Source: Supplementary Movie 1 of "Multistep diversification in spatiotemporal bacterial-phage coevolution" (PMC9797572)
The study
The authors inoculate motile Escherichia coli MG1655 together with the lytic bacteriophage T7 on soft-agar swimming plates, in which bacteria can migrate, and follow the plates by time-lapse imaging.

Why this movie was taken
It records the initial coevolution experiment. Four replicate plates (14 cm diameter, 0.3% agar in LB with kanamycin, 30 °C) are shown in a 2 x 2 layout. A 5 μl drop with about 7 million bacteria and about 13 phage particles was placed at each plate centre. Imaging is dark-field, shown in grey: brighter means more bacterial growth; phages are not seen directly, and a bright area that darkens is read as lysis. The bacteria carry YFP or CFP, but fluorescence is not shown. The first image was subtracted from later ones. Photographs were taken every 10 min for 7 days; the movie uses 300 of them with logarithmically increasing time gaps, so later steps span more time. The bar at the bottom is a time bar with hours printed, not a scale bar.

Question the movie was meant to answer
How does the distribution of bacterial growth and clearing change across each plate over time, and how do the four replicates compare?

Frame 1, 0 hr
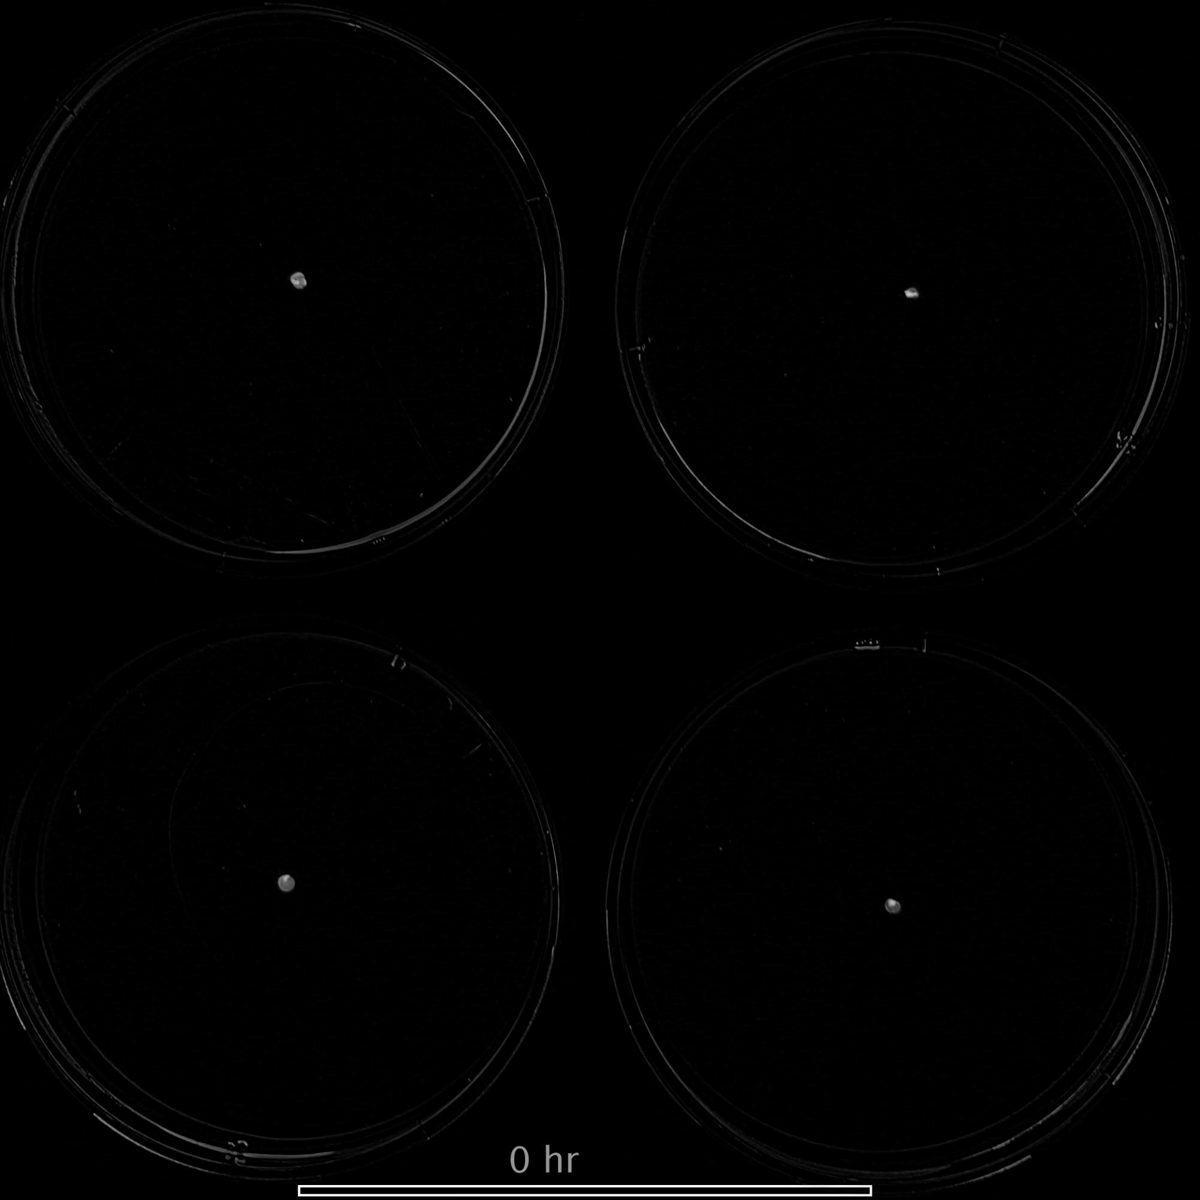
Each plate holds a predator and its prey in a shared landscape. *E. coli* MG1655 swims with flagella through the water-filled pores of 0.3% agar. As it grows, it depletes nutrients and attractant amino acids locally, and in plates like these cells normally chase the resulting gradients outward as an expanding front. T7 cannot swim. It diffuses, binds lipopolysaccharide on the cell surface, replicates and bursts the host within tens of minutes, releasing on the order of a hundred progeny, and infected cells that are still swimming may carry it further. Rare bacterial mutants with altered lipopolysaccharide can resist T7, sometimes at a cost to growth or motility. The experiment asks whether bacteria outrun phage, phage catch the front, or resistant lineages emerge, and where.

At 0 hr nothing has spread. All four plates show only a compact spot at the centre, most likely the inoculum drop itself rather than new growth, and the surrounding agar shows no bacterial haze. Phage start outnumbered by roughly 500,000 to one, so most cells are initially uninfected and no clearing is visible. With only about 13 phage per drop, chance differences in their number and position could probably make the replicates diverge. The rims and fine arcs are plate features, not bacteria.

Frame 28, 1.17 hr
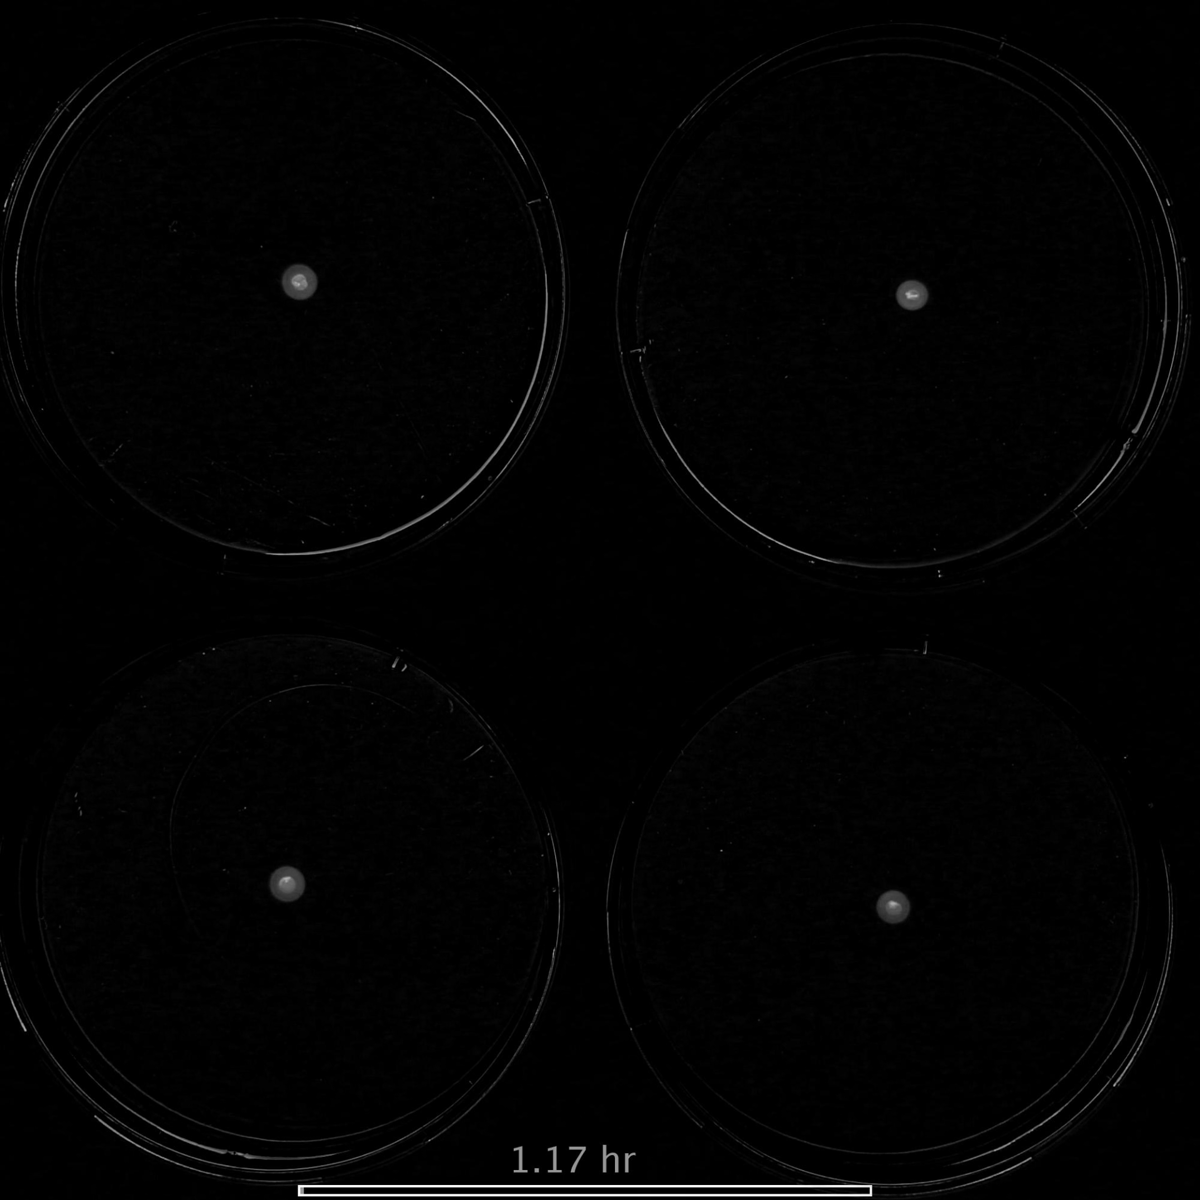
The bacteria have begun to multiply and leave the inoculation site. For about the first 20 minutes the spots barely change, as expected while cells adapt to fresh medium and the drop settles into the agar. By 0.67 hr they are enlarging, and by 1.17 hr each is a round patch roughly 8-9 mm across, about twice its starting width, with a fainter halo around a brighter core. Doublings probably raise the density enough to scatter light, while flagellar swimming carries cells outward. The halo's even shape fits random swimming or an early chemotactic response. Diffusion of the drop could contribute, and faint edges may simply have crossed the detection limit.

No patch shows a dark gap. T7 may already have completed a burst or two, but starting from about 13 particles, even two rounds would probably leave phage fewer than bacteria, so losses would be invisible. The four replicates remain closely matched, apart from slight differences in patch size, so any phage-driven divergence has yet to appear.

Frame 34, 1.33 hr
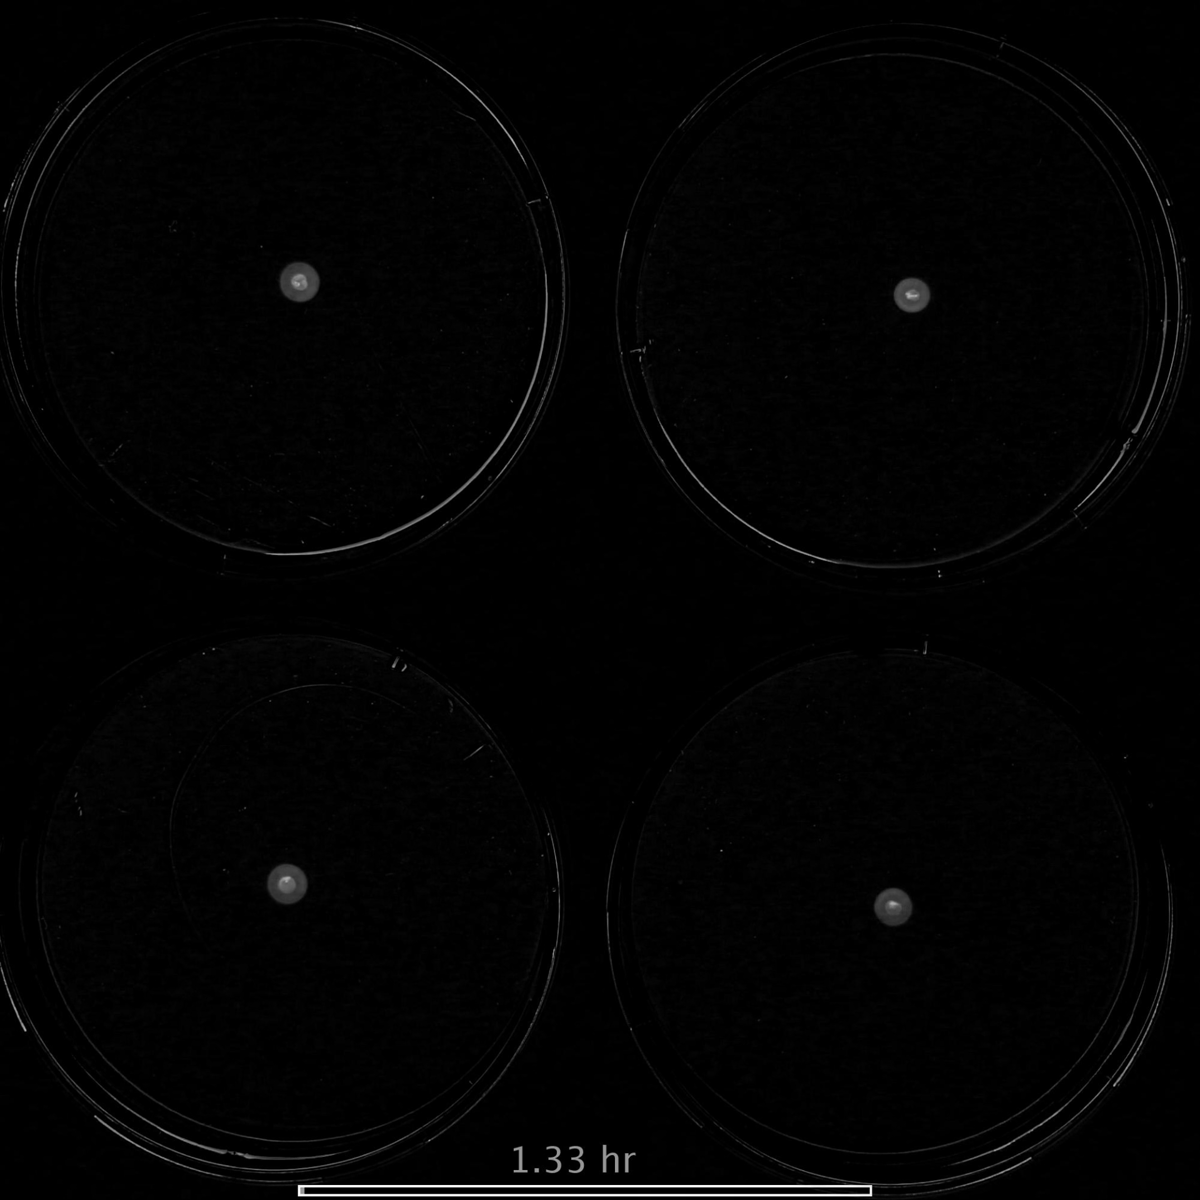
The bacteria keep swimming outward and multiplying, and no lysis is visible yet. In ten minutes each patch widens by about a tenth, to roughly 9-10 mm. That moves the edge about 0.5 mm, or just over 3 mm per hour, plausible for a swimming population beginning to migrate through soft agar. The disc around the core does not brighten behind this advance, and the core itself dims slightly. If the cells are still dividing, they are probably dispersing outward about as fast as they double, so new cells go into fresh area rather than higher density. A few unseen lysed cells could also offset growth. No separate dense ring marks a mature chemotactic front.

The small, irregular bright core hardly changes shape, so it is probably mostly where the drop landed, with dense cells or disturbed agar, rather than a site of faster growth.

T7 is presumably amplifying unseen, but no patch has a dark sector. All four replicates expand similarly, with the upper-right patch slightly smaller.

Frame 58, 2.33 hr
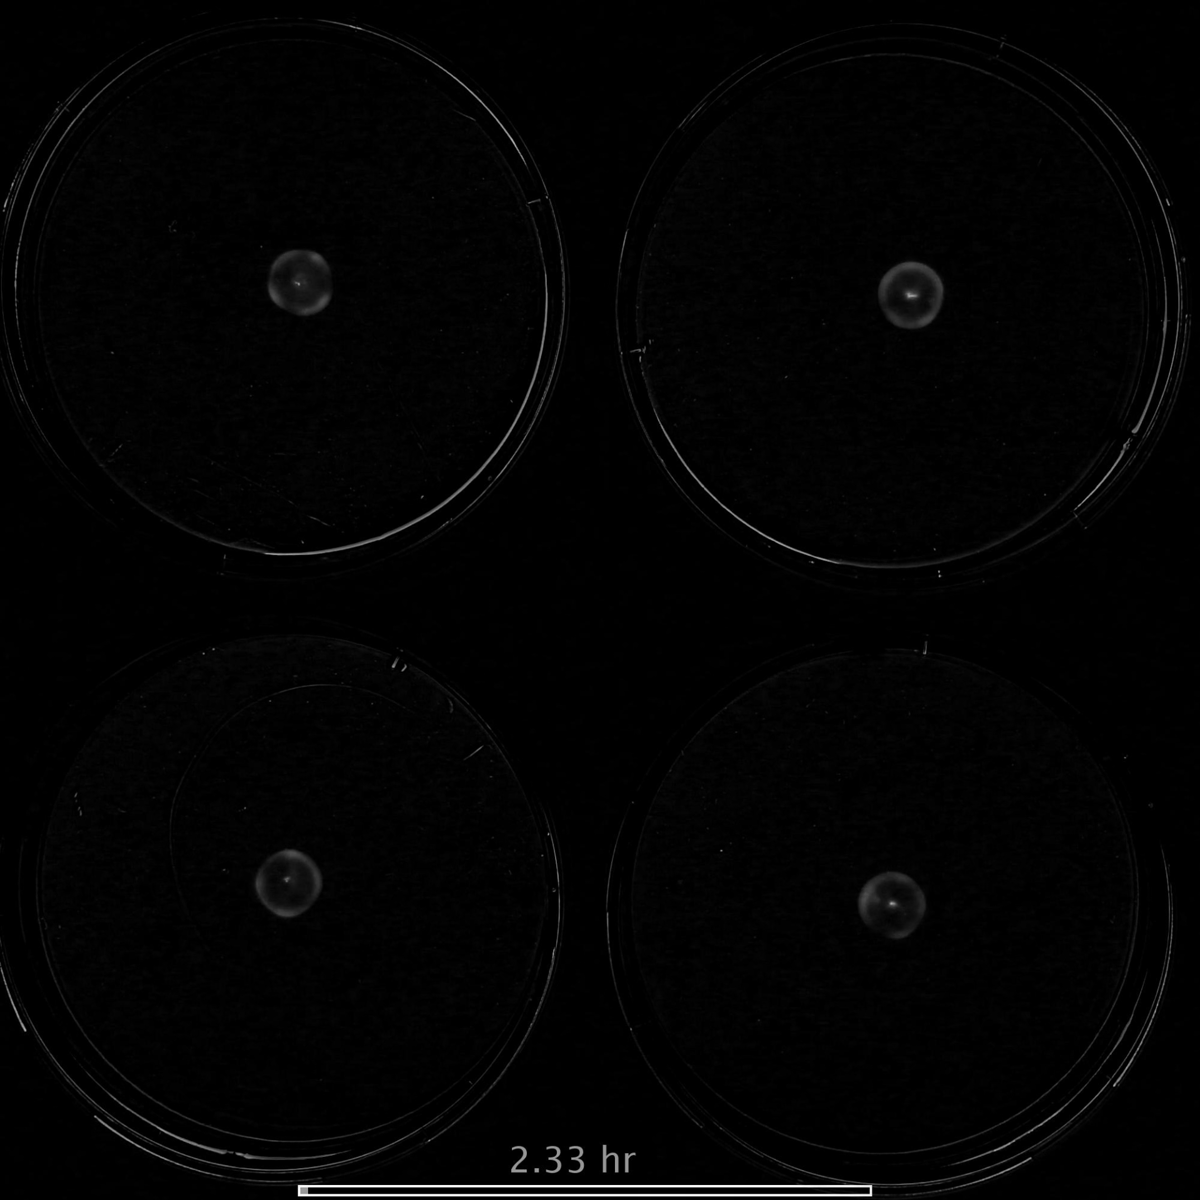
T7 has probably caught up with its hosts: lysis appears to be hollowing out each patch while survivors at the rim keep migrating. The patches widen to about 16-17 mm, an edge advance of roughly 3.5 mm per hour. From about 1.67 hr the zone around the core dims inside a brighter rim. At first this resembles phage-free plates from the same study, where a ring of migrating cells also leaves a thinner zone behind it. There, however, dense growth refills the centre by 2-2.5 hr. Here the interior falls below half the rim's brightness by 2 hr and keeps darkening, so chemotaxis alone does not explain it. Three bursts of 100-200 phage, starting from 13, could outnumber the bacteria by about now, so the timing fits.

The rim is fading and becoming uneven late on, especially in the upper-left plate, so phage may be reaching the front; the upper-right rim remains the most continuous. The core also shrinks, in some plates to a small point, so more of it was living cells than I suggested earlier. Resistance cannot be judged yet.

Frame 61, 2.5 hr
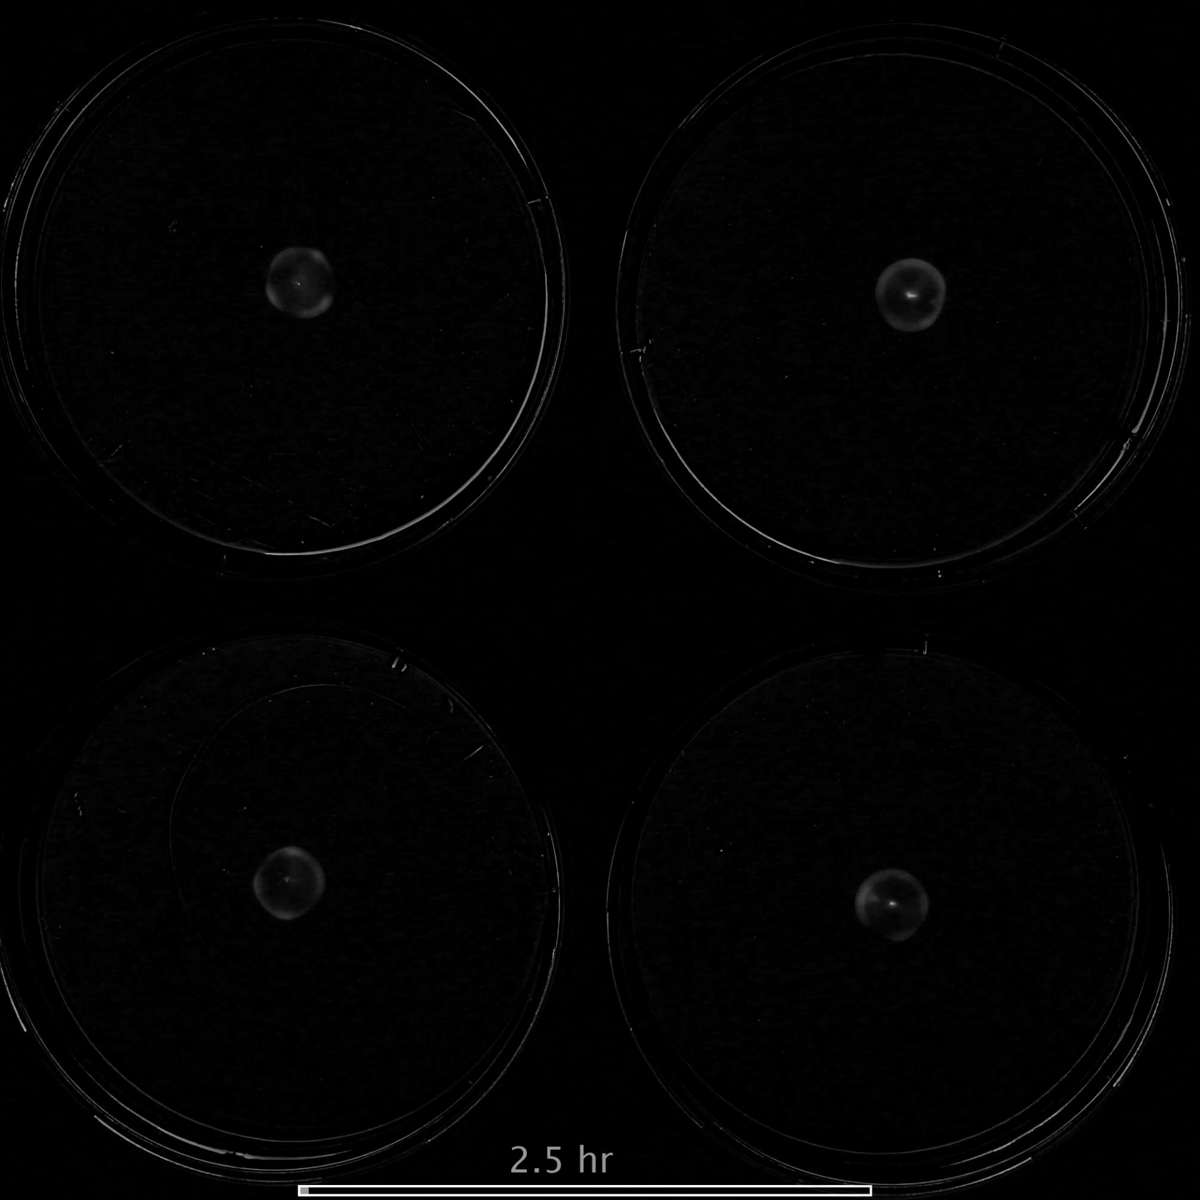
Phage now appear to be overrunning the migrating front, breaking through at particular places while bacteria between them keep swimming and dividing. In ten minutes every rim loses about a quarter of its brightness, so the decline is general as well as local. The upper-right patch still widens from about 16.5 to nearly 18 mm, so its surviving edge moves at least as fast as before, yet its right side flattens and a dim notch opens in the lower right of the rim. The lower-left rim turns angular. The upper-left rim is reduced to a few brighter arcs separated by faint stretches, and the lower-right plate keeps its brightest growth on its left side, beside a widening gap.

Chemotaxis alone should keep the ring even, as it is in phage-free plates of the same study, so this patchiness strengthens the lysis reading. T7 probably reached the rim at scattered points, by diffusion or inside infected swimmers, with local bursts slowing the advance there. Few founding phage could explain why gap positions differ between replicates. The remaining arcs may simply be cells not yet infected; nothing here shows resistance.

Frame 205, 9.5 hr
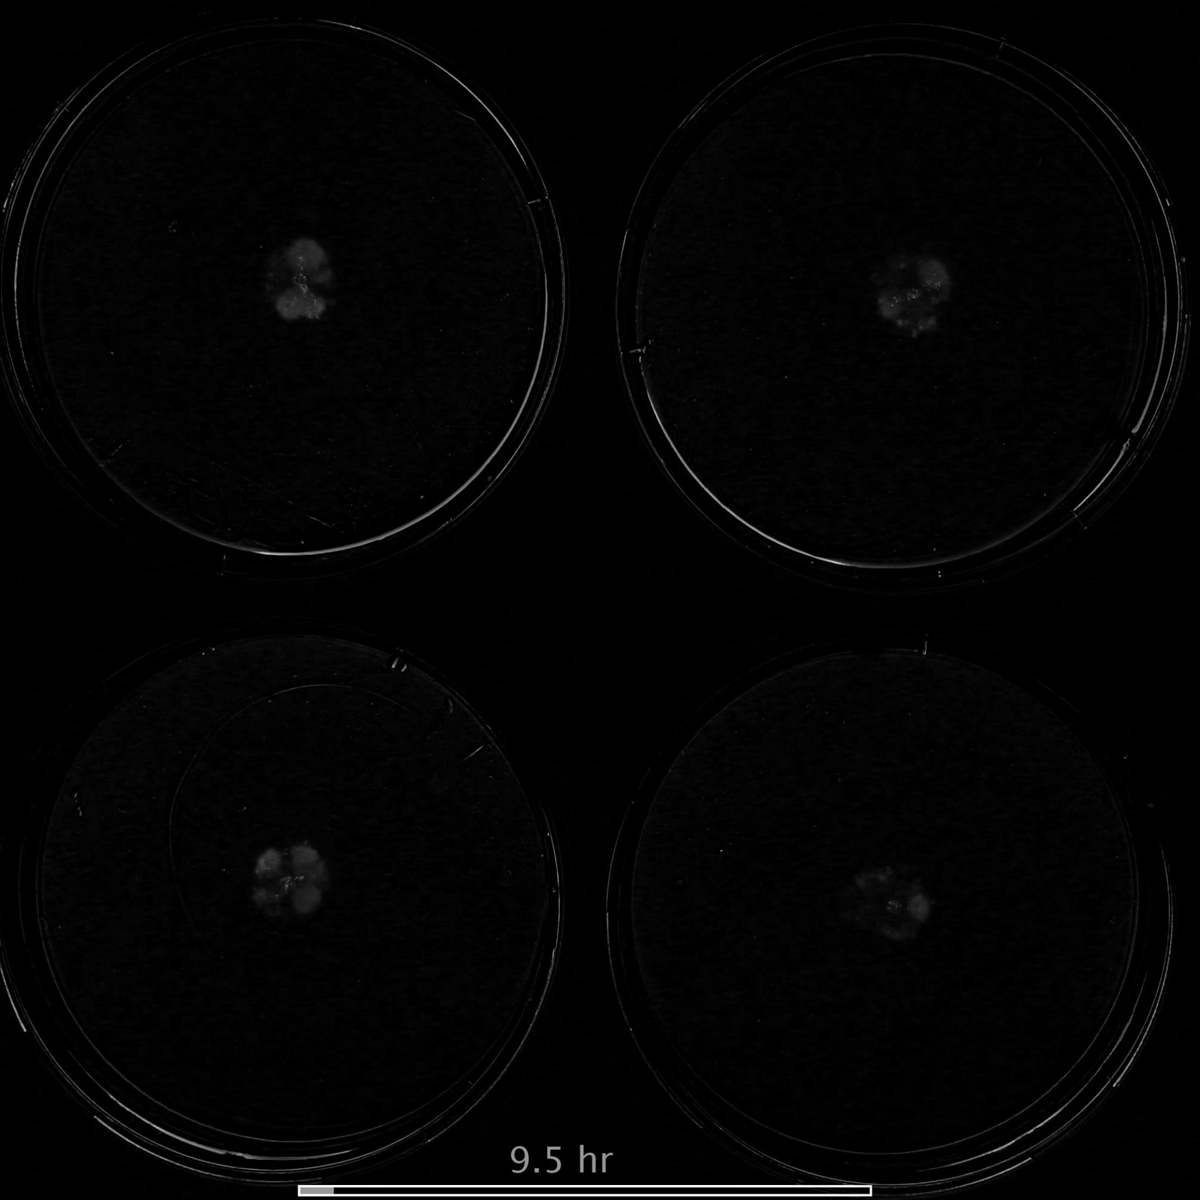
T7 won the first round, and a small minority of bacteria is now rebuilding each population. The migrating rims dimmed fast: by 3.5 hr only faint arcs lingered, clearest in the two right-hand plates, and by 4.67 hr these were gone too, as expected if the arcs were susceptible cells awaiting infection. In phage-free plates of the same study the front never faded. Only a faint residue persisted to about 7 hr. Patches then emerged from about 7.5-8 hr and brightened strongly by 9.5 hr, and small bright specks appeared at each inoculation site.

Because phage should be abundant throughout this lysed ground, the regrowing cells are probably resistant mutants, perhaps already present before the crash. Several hours of unseen doubling from few founders would explain both the delay and the separate clusters. In the lower-right plate, the brightest regrowth lies opposite the last surviving arc, arguing against simple escape there. Cluster number and position differ between plates, and the lower-right recovers least.

Regrowth stays largely within the old footprint, so motility may be impaired, or the clusters may simply be young. Resistance itself is not tested here.

